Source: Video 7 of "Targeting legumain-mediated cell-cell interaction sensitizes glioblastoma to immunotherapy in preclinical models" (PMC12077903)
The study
The authors ask what legumain, a protease highly expressed in tumour-associated macrophages, does in macrophages and in glioblastoma cells. They use inhibitors, knockdown, recombinant protein and mouse tumour models.

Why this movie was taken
It belongs to a set tracking single macrophages in culture with or without a legumain inhibitor. Videos 7 and 8 are a pair for the inhibitor RR-11a (20 nmol/L). From the order of the set, the cells are probably primary mouse bone marrow-derived macrophages, and Video 7 is probably the untreated control; neither is stated in the caption. Cells in 96-well plates were imaged in an Incucyte every 15 min for 24 h; the 97 frames fit this. One panel: a grey image of the cells with a coloured overlay of circles and lines, apparently spots and tracks from the TrackMate software. The paper text does not explain the colours; they run blue to red from left to right and are not a fluorescent marker. No clock or scale bar is visible.

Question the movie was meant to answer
How do individual macrophages move over a day in culture, and does their speed depend on legumain activity?

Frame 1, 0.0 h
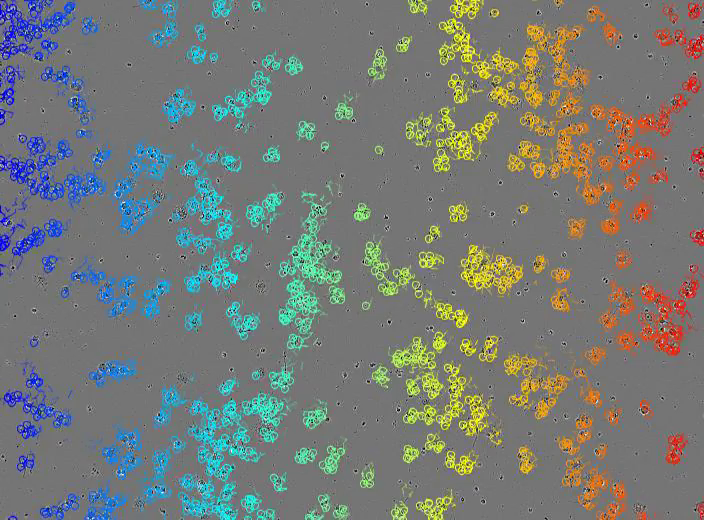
These are macrophages, probably primary bone marrow-derived cells, living on a flat culture surface with no apparent attractant source. In other work, macrophages on such surfaces crawl by pushing out actin-rich lamellipodia, gripping through integrins and podosomes, and pulling the rear in with myosin II; without a gradient they wander, turning often and travelling little overall. Legumain is an asparaginyl endopeptidase that works mainly in acidic lysosomes but can also be secreted, and it can degrade fibronectin, a matrix protein that cells grip (PMC9788469). It might influence crawling by processing matrix, adhesion proteins or other proteases, or by changing signalling. The paired movies test whether blocking it with RR-11a alters speed; this one is probably the untreated baseline.

At the start, the macrophages are unevenly spread, marking about a quarter of the field as loose groups and isolated cells separated by open substrate, so most have room to move while those in groups may obstruct or hold each other. Their outlines and protrusions are hard to resolve under the overlay. Several circles often crowd around what looks like one cell, so circles probably do not count cells one for one. The small, halo-ringed bodies left unmarked could be debris or dead or unattached cells. Track lines are already drawn in this first frame, some over bare substrate beside a cell, so they must include steps still to come; mostly short and tangled, they hint at local wandering, but no movement has yet been seen.

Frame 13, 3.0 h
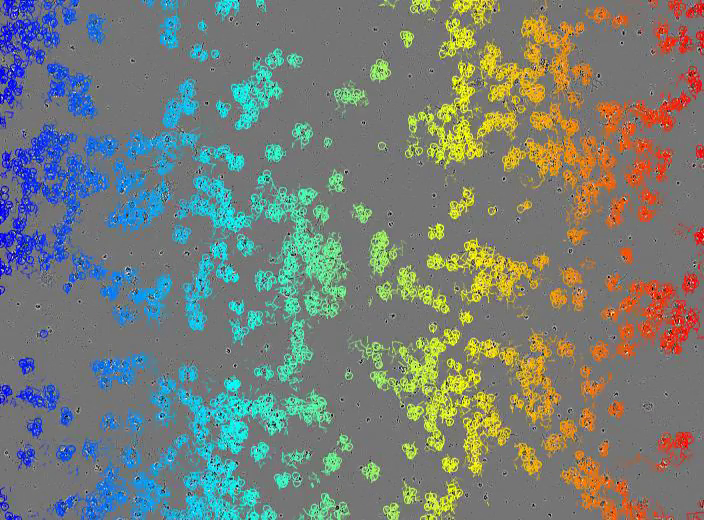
The macrophages shift and reshape locally without migrating as a population. Over these 3 h, groups change outline and some neighbouring patches join, but the main open lanes persist and several isolated cells stay almost in place. With no common direction, this fits the undirected crawling expected without a gradient: protrusions probably extend, grip and retract repeatedly, with little net travel.

Marked areas also become denser and broader across the field, from about 25% to 35% of it. Division is unlikely to explain so widespread a rise this quickly. More probably, the cells are flattening and spreading, giving the tracker more contrast features per cell, with some crawling outward as well. Detection clearly contributes: one granular cell between groups carries no circle for most of the first 1.5 h, then gains circles while barely moving. More circles therefore need not mean more cells. Spot switching could inflate measured speed, and so could small shifts of the whole field between frames, which move cells and stuck debris together.

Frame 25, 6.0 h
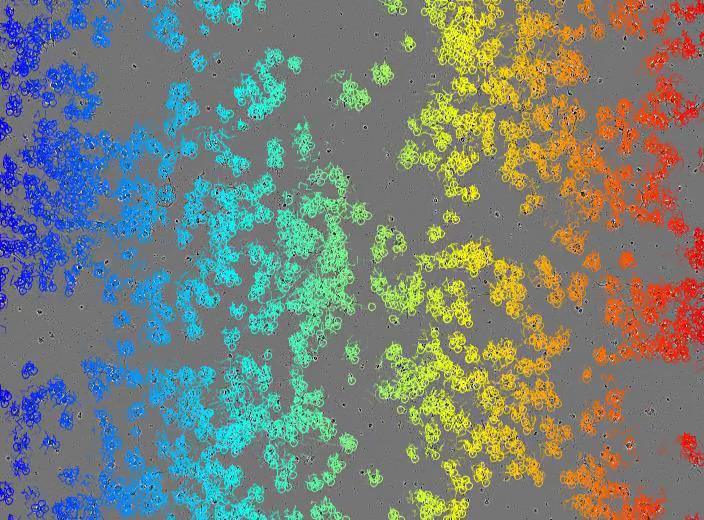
The macrophages are loosening out of their clumps and rearranging locally, still without any shared heading. Groups on both sides grow more open and cells occupy some of the substrate between them, while the widest bare lanes persist. The narrow chain joining the two central groups detaches from the upper group, then breaks from the lower one, and by 6 h links both again. Contacts that form and dissolve within an hour or two suggest weak, temporary adhesion rather than epithelial-like junctions, with each cell probably crawling by its own cycles of protrusion and retraction.

The isolated pair in the upper centre differs within itself. The upper member barely shifts, but the lower one resolves into two touching bodies by about 3.5 h and covers clearly more substrate by 6 h. It may have held packed cells that are now spreading apart, or a cell may have divided; the overlay hides which.

Random wandering would by itself spread crowded cells into free space; contact repulsion might add to it, but single collisions cannot be resolved. The marked area still increases, probably through cell spreading and denser detection as well as dispersal; some division cannot be excluded. Any legumain contribution needs the paired movie.

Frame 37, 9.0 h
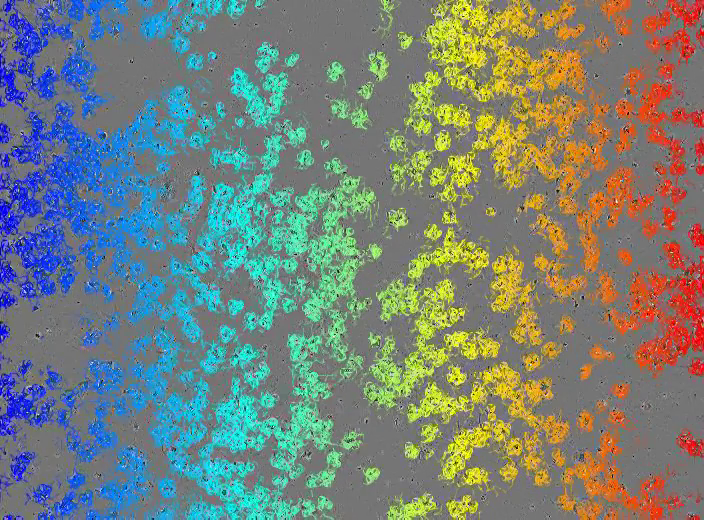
The macrophages keep dispersing into nearby free substrate, with short gaps closing while wide ones survive. The lane between the left-central and lower-left groups stays mostly bare until about 7.5 h, then cells appear along it from both margins and by 9 h it is broken up. The broad lane through the upper centre stays largely empty. Random wandering predicts this, because without persistent direction the time to cross a gap rises roughly with the square of its width. Entry from both sides argues against a shared attractant.

In the upper centre, the lower member of the isolated pair opens from a touching cluster into about four separate bodies between roughly 6.5 and 9 h, while its upper neighbour stays whole. Cells that were packed together probably let go and crawled apart, which again suggests weak contacts; division earlier in the cluster could have supplied some of them.

Marked area jumps across the field at 8 h and falls back over the next hour. Stuck debris and cells all shift together by about one circle diameter in that frame and mostly return in the next, so this is a jump of the stage, not a burst of crawling. Unless corrected, it would be scored as macrophage speed.

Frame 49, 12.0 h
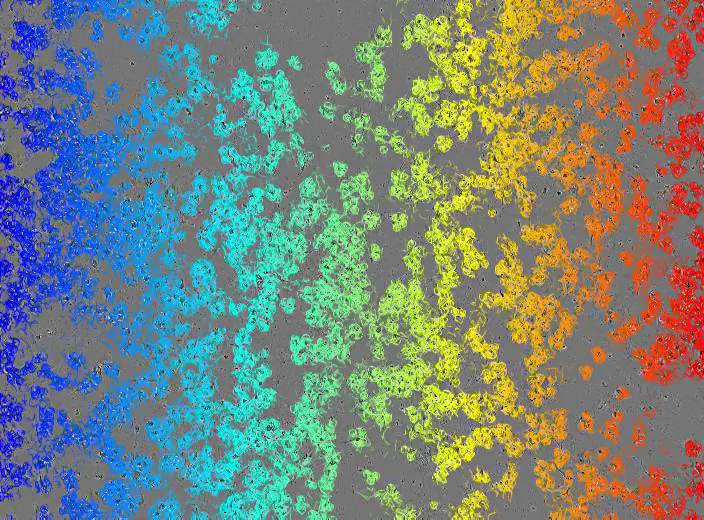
The macrophages continue to disperse, and their scattering now bridges a central gap. The groups on either side of the lower-central lane advance into it in small steps, and by 12 h they meet along part of its length. Cells also enter the bare patch near the left edge from its margins, while the large lower-right clearing persists. This slow filling from several sides still fits random crawling into free space. The upper-centre cells that had separated now form a loose string approaching the group to their right, so contact there is again temporary.

Motility differs between cells. One small tracked body in the central-right clearing stays fixed for all 3 h, and two isolated patches at lower right barely shift, while nearby groups rearrange. Field drift therefore cannot explain the rearrangement. The fixed body could be dead or quiescent; the slow patches may be strongly adherent or cycling protrusions without net advance. A mean speed would blend these states, so a legumain effect could reflect either the fraction of cells moving or their pace.

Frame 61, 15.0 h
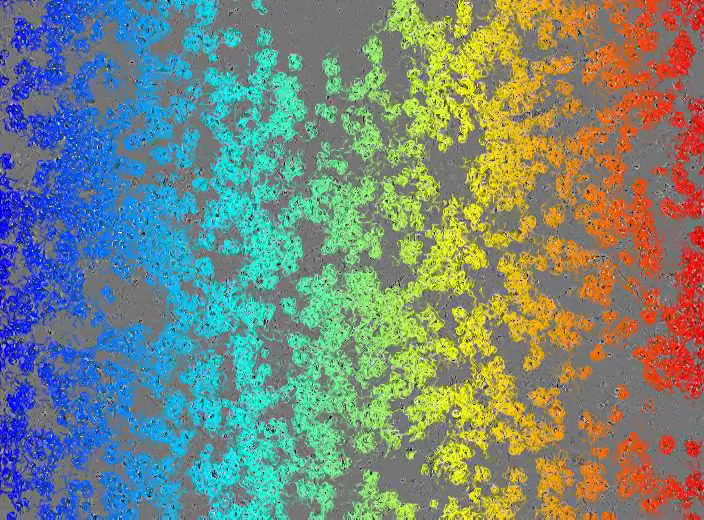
The macrophages are now opening new space as well as filling old space. In the crowded lower-left region, a gap appears by about 12.5 h and widens steadily to several cell widths, while the older bare patch beside it shrinks as cells enter, mainly from below. One cell stays almost fixed inside the new clearing as its neighbours leave. That argues against field drift, and the steady widening, with no obvious unmarked cells left behind, makes lost detection unlikely. Near the centre, a once continuous group splits in two, again suggesting weak contacts.

Random wandering can produce such clearings by chance, but on average it evens out density. Neighbours may therefore also be pulling on, sticking to or following one another, though individual contacts are not resolved.

The dispersal is thus not one-way: occupied and free substrate turn over locally even while total cover climbs from about 57% to 66% of the field. Cells can stay motile after a gap closes, so coverage alone cannot report speed.

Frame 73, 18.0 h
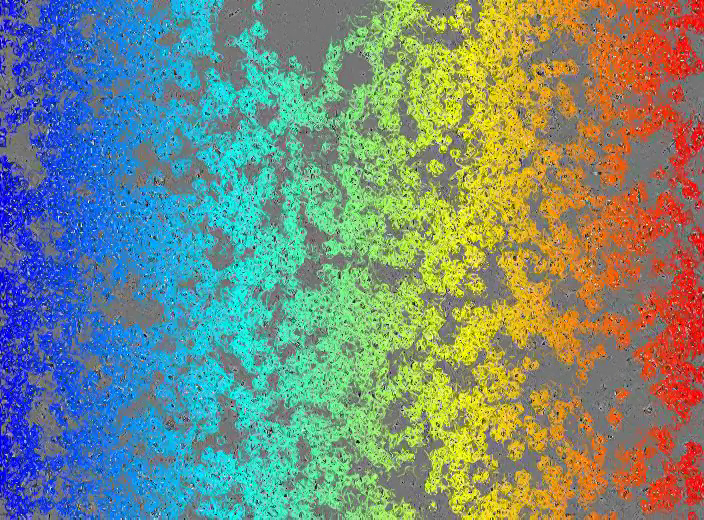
The macrophages now fill space faster than they vacate it, and their scattered groups are becoming a loose, nearly continuous network. The clearing that opened in the lower-left region shrinks again as cells occupy its margins, the lone patch near the centre merges with its neighbours, and cells in the upper centre link the groups on either side around remaining bare pockets. The cleft between the two central groups narrows only slowly, and the upper and lower-right clearings persist, so filling is still local and undirected.

Wandering alone redistributes cells; it cannot fill gaps on both sides of the field without leaving others. Cell spreading or division probably contributes, and bone marrow-derived macrophages can divide if given M-CSF, but no division is resolved here. Denser detection may add to it, although marked cover climbs smoothly, from about 66% to 78%, with no sudden step. In such crowding, collisions could shorten real paths while neighbouring spots become easier to confuse, making measured speed harder to interpret.

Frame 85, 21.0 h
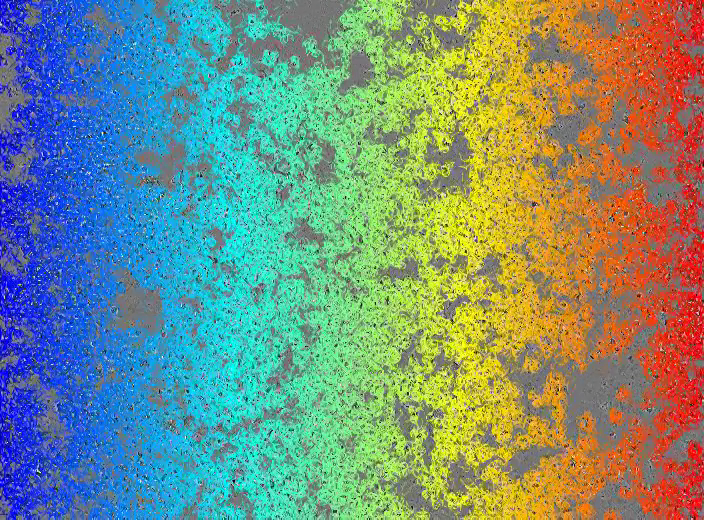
The macrophages keep closing the gaps between them, and most now lie in one loose sheet with bare pockets. The cleft between the two central groups, which had been narrowing slowly, is bridged and only a short pocket remains. Cells also crowd into the upper-centre lane. At the lower-right clearing, cells advance mainly from the side nearest the centre, cutting off its inner arm. Two isolated patches inside it barely move, so motility still varies between cells and field drift is unlikely.

Filling is uneven: the lower-left hole shrinks until about 19 h and then widens again despite its crowded margins, a pocket right of centre persists, and one small gap near the upper-left edge grows while most of that edge fills. This fits local wandering and turnover better than a coordinated front. The net gain in cover, to about 87% of the field, again probably needs spreading or division, although detection flickers around 20 h.

Long track lines reach into the lower-right clearing from its margin from about 19 h. They could be quick moves into free space or wrong links between neighbouring spots, which would inflate speed.

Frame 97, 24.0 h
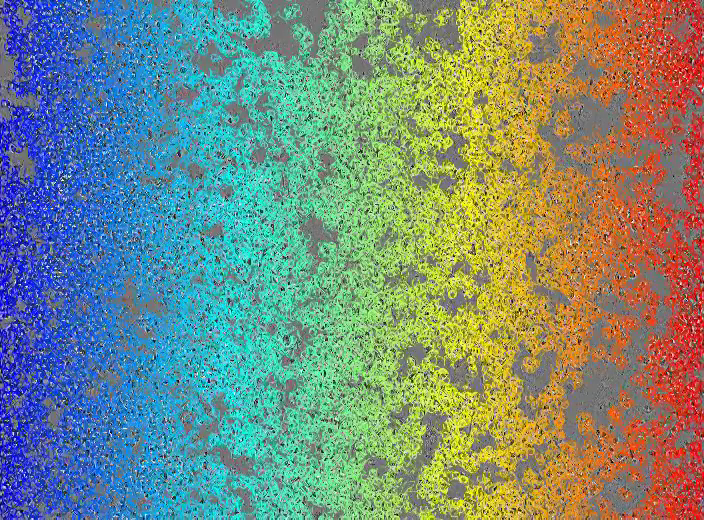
The macrophages are still exchanging occupied and free substrate after a day, now with filling and clearing closer to balance: marked cover levels off near 87 to 89% of the field. The lower-left hole that had resisted filling shrinks from about 22.5 h as cells enter from several sides, leaving only a ragged remnant, and the pocket right of centre breaks up. Meanwhile a clearing in the upper right widens, mostly by 22 h, and a thin slit appears inside a crowded right-hand group. Crowding therefore has not locked the cells into a fixed sheet: contacts probably still release under pull from neighbouring cells, although retraction of spread cells could open gaps too.

The lower-right clearing is smaller but persists, with its isolated patches nearly in place, so motility remains uneven. No common heading emerges over the day, consistent with local, undirected crawling. The overlay thins steadily from about 22.5 h, probably because track lines run out of later steps as the recording ends. That is not slowing, and it leaves small late openings, as near the right edge, doubtful. Any legumain dependence still needs comparison of track speeds with the paired movie.

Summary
Macrophages on a flat surface probably crawl by repeatedly extending, gripping and retracting protrusions, although the overlay hides these. With no apparent attractant, they wander and share no heading.

At 0 h they form loose groups and isolated patches on mostly bare substrate. By 6 h groups loosen and short gaps begin to fill, while links form and break within hours, suggesting weak contacts. By 12 h cells entering from both sides bridge a lower-central lane, while some isolated patches hardly move. From about 12.5 h a clearing opens in the crowded lower-left region, then shrinks by 18 h as the groups join into a network. From 18 to 24 h most cells form a loose sheet, yet gaps still close in some places and open in others; the lower-left hole widens again before it finally fills.

Marked area rises more than threefold, from about 25% to 87% of the field. Redistribution within the field cannot explain that; spreading, division, entry from outside and denser detection may all contribute.

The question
The movie partly answers how the macrophages move: locally, without common direction, unevenly between cells, and still rearranging after a day. Frames from 3 to 12 h show this best, when gaps fill from several sides while a few patches stay in place. At 18 and 24 h crowding hides individual paths.

It does not answer whether speed depends on legumain. It shows one condition, probably untreated, and gives no speed values or scale. Several spots can mark one cell, and wrong links could inflate speed. The whole field also jumps between frames, typically by about a quarter of a circle diameter in the first 12 h and by about a full diameter at 8 h; uncorrected, this adds false speed to every track. The paired Video 8 starts much denser, marking about 55% of its field at 0 h and nearly 90% by 6 h, so a difference in speed could reflect crowding. A fair comparison needs field-registered tracks at matched density, for example this movie near 12 h against the start of Video 8, and ideally new fields seeded equally.

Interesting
1. *Cover rises across the field and is nearly continuous by 24 h.* Cells may be spreading, dividing or both. One compact patch in the upper centre becomes two bodies by 3.5 h and about four by 9 h, which packed cells letting go or division could produce. I am confident that marked area rises, but unsure how much is cellular because detection also changes. Nuclear labelling with cell-area segmentation and EdU, with and without M-CSF, would separate these causes.

2. *Clearings open within crowded regions, at lower left from 12.5 h and upper right from about 21 h.* Neighbours may pull on, adhere to or follow one another, or spread cells may retract. I am fairly confident of both openings, but their cause is a guess. Sparse membrane labelling, traction measurements and myosin II inhibition could test it.

3. *Some isolated patches barely move for hours while nearby groups rearrange.* They could be dead, quiescent or strongly adherent, or may lack stimulation from neighbours. I am moderately confident in the difference, but not in cell state. Viability dye, podosome imaging, and sparse cultures given conditioned medium would help; inhibitor effects should be analysed per cell.

